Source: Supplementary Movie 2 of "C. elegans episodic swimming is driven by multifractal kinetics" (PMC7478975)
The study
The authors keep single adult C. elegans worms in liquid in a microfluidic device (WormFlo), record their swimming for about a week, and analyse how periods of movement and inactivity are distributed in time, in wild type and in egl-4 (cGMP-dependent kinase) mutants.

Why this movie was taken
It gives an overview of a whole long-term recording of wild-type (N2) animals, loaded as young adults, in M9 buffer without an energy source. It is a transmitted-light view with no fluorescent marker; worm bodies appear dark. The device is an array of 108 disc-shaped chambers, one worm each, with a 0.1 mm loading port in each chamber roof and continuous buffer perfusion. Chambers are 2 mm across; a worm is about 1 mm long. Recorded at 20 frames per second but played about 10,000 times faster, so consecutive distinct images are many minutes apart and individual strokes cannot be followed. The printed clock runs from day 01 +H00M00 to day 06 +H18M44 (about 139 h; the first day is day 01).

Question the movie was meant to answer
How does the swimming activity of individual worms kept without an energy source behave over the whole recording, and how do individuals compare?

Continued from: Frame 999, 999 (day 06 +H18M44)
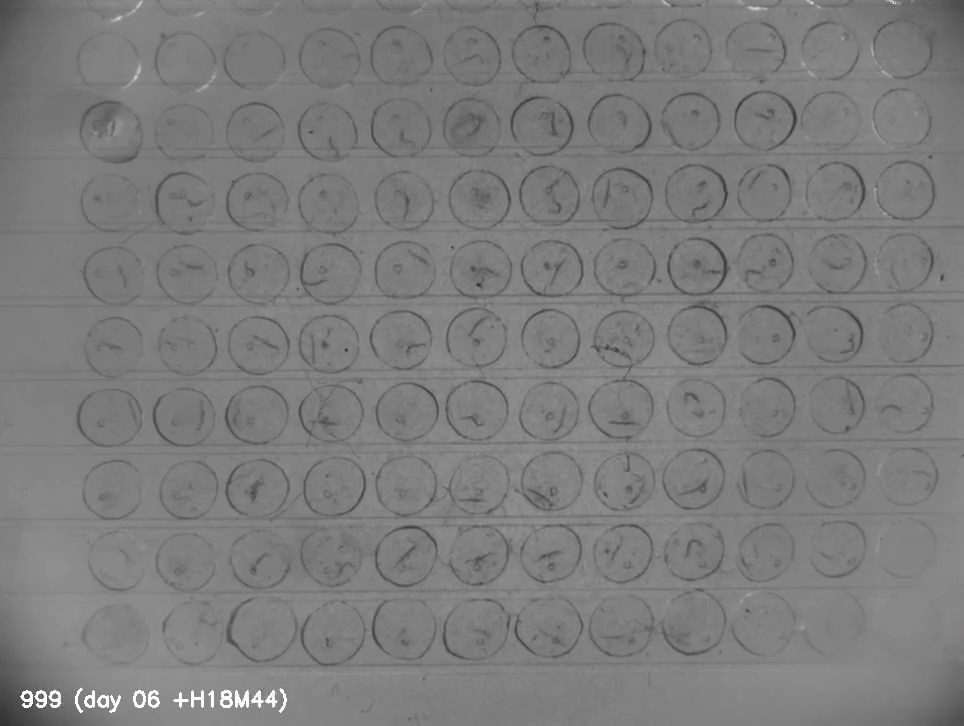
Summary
Each adult N2 worm swims by alternating body-wall muscle contraction on opposite sides, driven by its motor circuit. Buffer brings no fuel, so ATP must come from glycogen, fat and, probably later, recycled tissue. Of 102 animals moving at the start, about 100 changed posture or place in nearly every 17-minute step during the first 4.4 hours. That number fell to about 71 by 25 hours and 62 by 34 to 50 hours, then to 50 by 77 hours, 40 by 95 to 106 hours and 26 at the end. Chambers with almost no movement rose from none to 58. Decline thus began within the first day and advanced through scattered individual stops. Many early-stopping bodies paled or lost their outline, so part of this is loss of a visible worm, not rest. The fourth row's seventh worm stopped by about day 04 +H09 and never recovered. Others, such as the fifth row's sixth, bent strongly to 139 hours.

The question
Largely answered for activity. Without an energy source, the array's activity declines gradually for days, individuals stop at very different times, and there is no shared arrest. Some stops are reversible: the bottom row's fifth worm was a still rod for over six hours on day 01 and later bent repeatedly; the fourth row's third held a hook for over two hours near 94 to 96 hours; the third row's fifth stopped for about four hours and resumed near day 06 +H00M57, before settling again; the second row's seventh stopped for about four hours near the end. Among 28 persistently active worms, 17-minute steps without any change rose from about 0.1% in the first two days to 5% in the last 14 hours, so detectable rests become more common late. Shorter rests exist from the start: real-time footage shows only about a quarter of chambers moving at any moment. The movie cannot give stroke rate or the full distribution of bout lengths, and cannot test EGL-4. In related work on starved wild type, neither active nor inactive durations showed a clear exponential cut-off (PMC9213454).

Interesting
First, several worms moved again after hours of stillness. This could be long quiescence. I am fairly sure of the recoveries, but unsure of the cause, since snagging and flow are possible. Full-rate video, a light touch during arrest, and egl-4 mutants would test it.

Second, some bodies became straight, paled and dissolved into smears, as in the bottom row's fifth chamber near 70 to 76 hours. They could be decaying, leaving focus or escaping by the port, or be mothers consumed by larvae hatched inside, which starvation promotes (PMC3229504). The loss of outline is sure; internal hatching is a guess. Higher magnification and sterile animals would separate these.

Third, worms in the second row's seventh, third row's fifth and eighth, and sixth row's eighth chambers moved after probable bubbles cleared, suggesting tolerance of brief interrupted perfusion. The sixth row's seventh stayed straight, but it had stopped about 3.5 hours before its bubble. Confidence is moderate for survival, low for any oxygen effect. Controlled bubbles with an oxygen sensor, using hif-1 mutants, would test it.

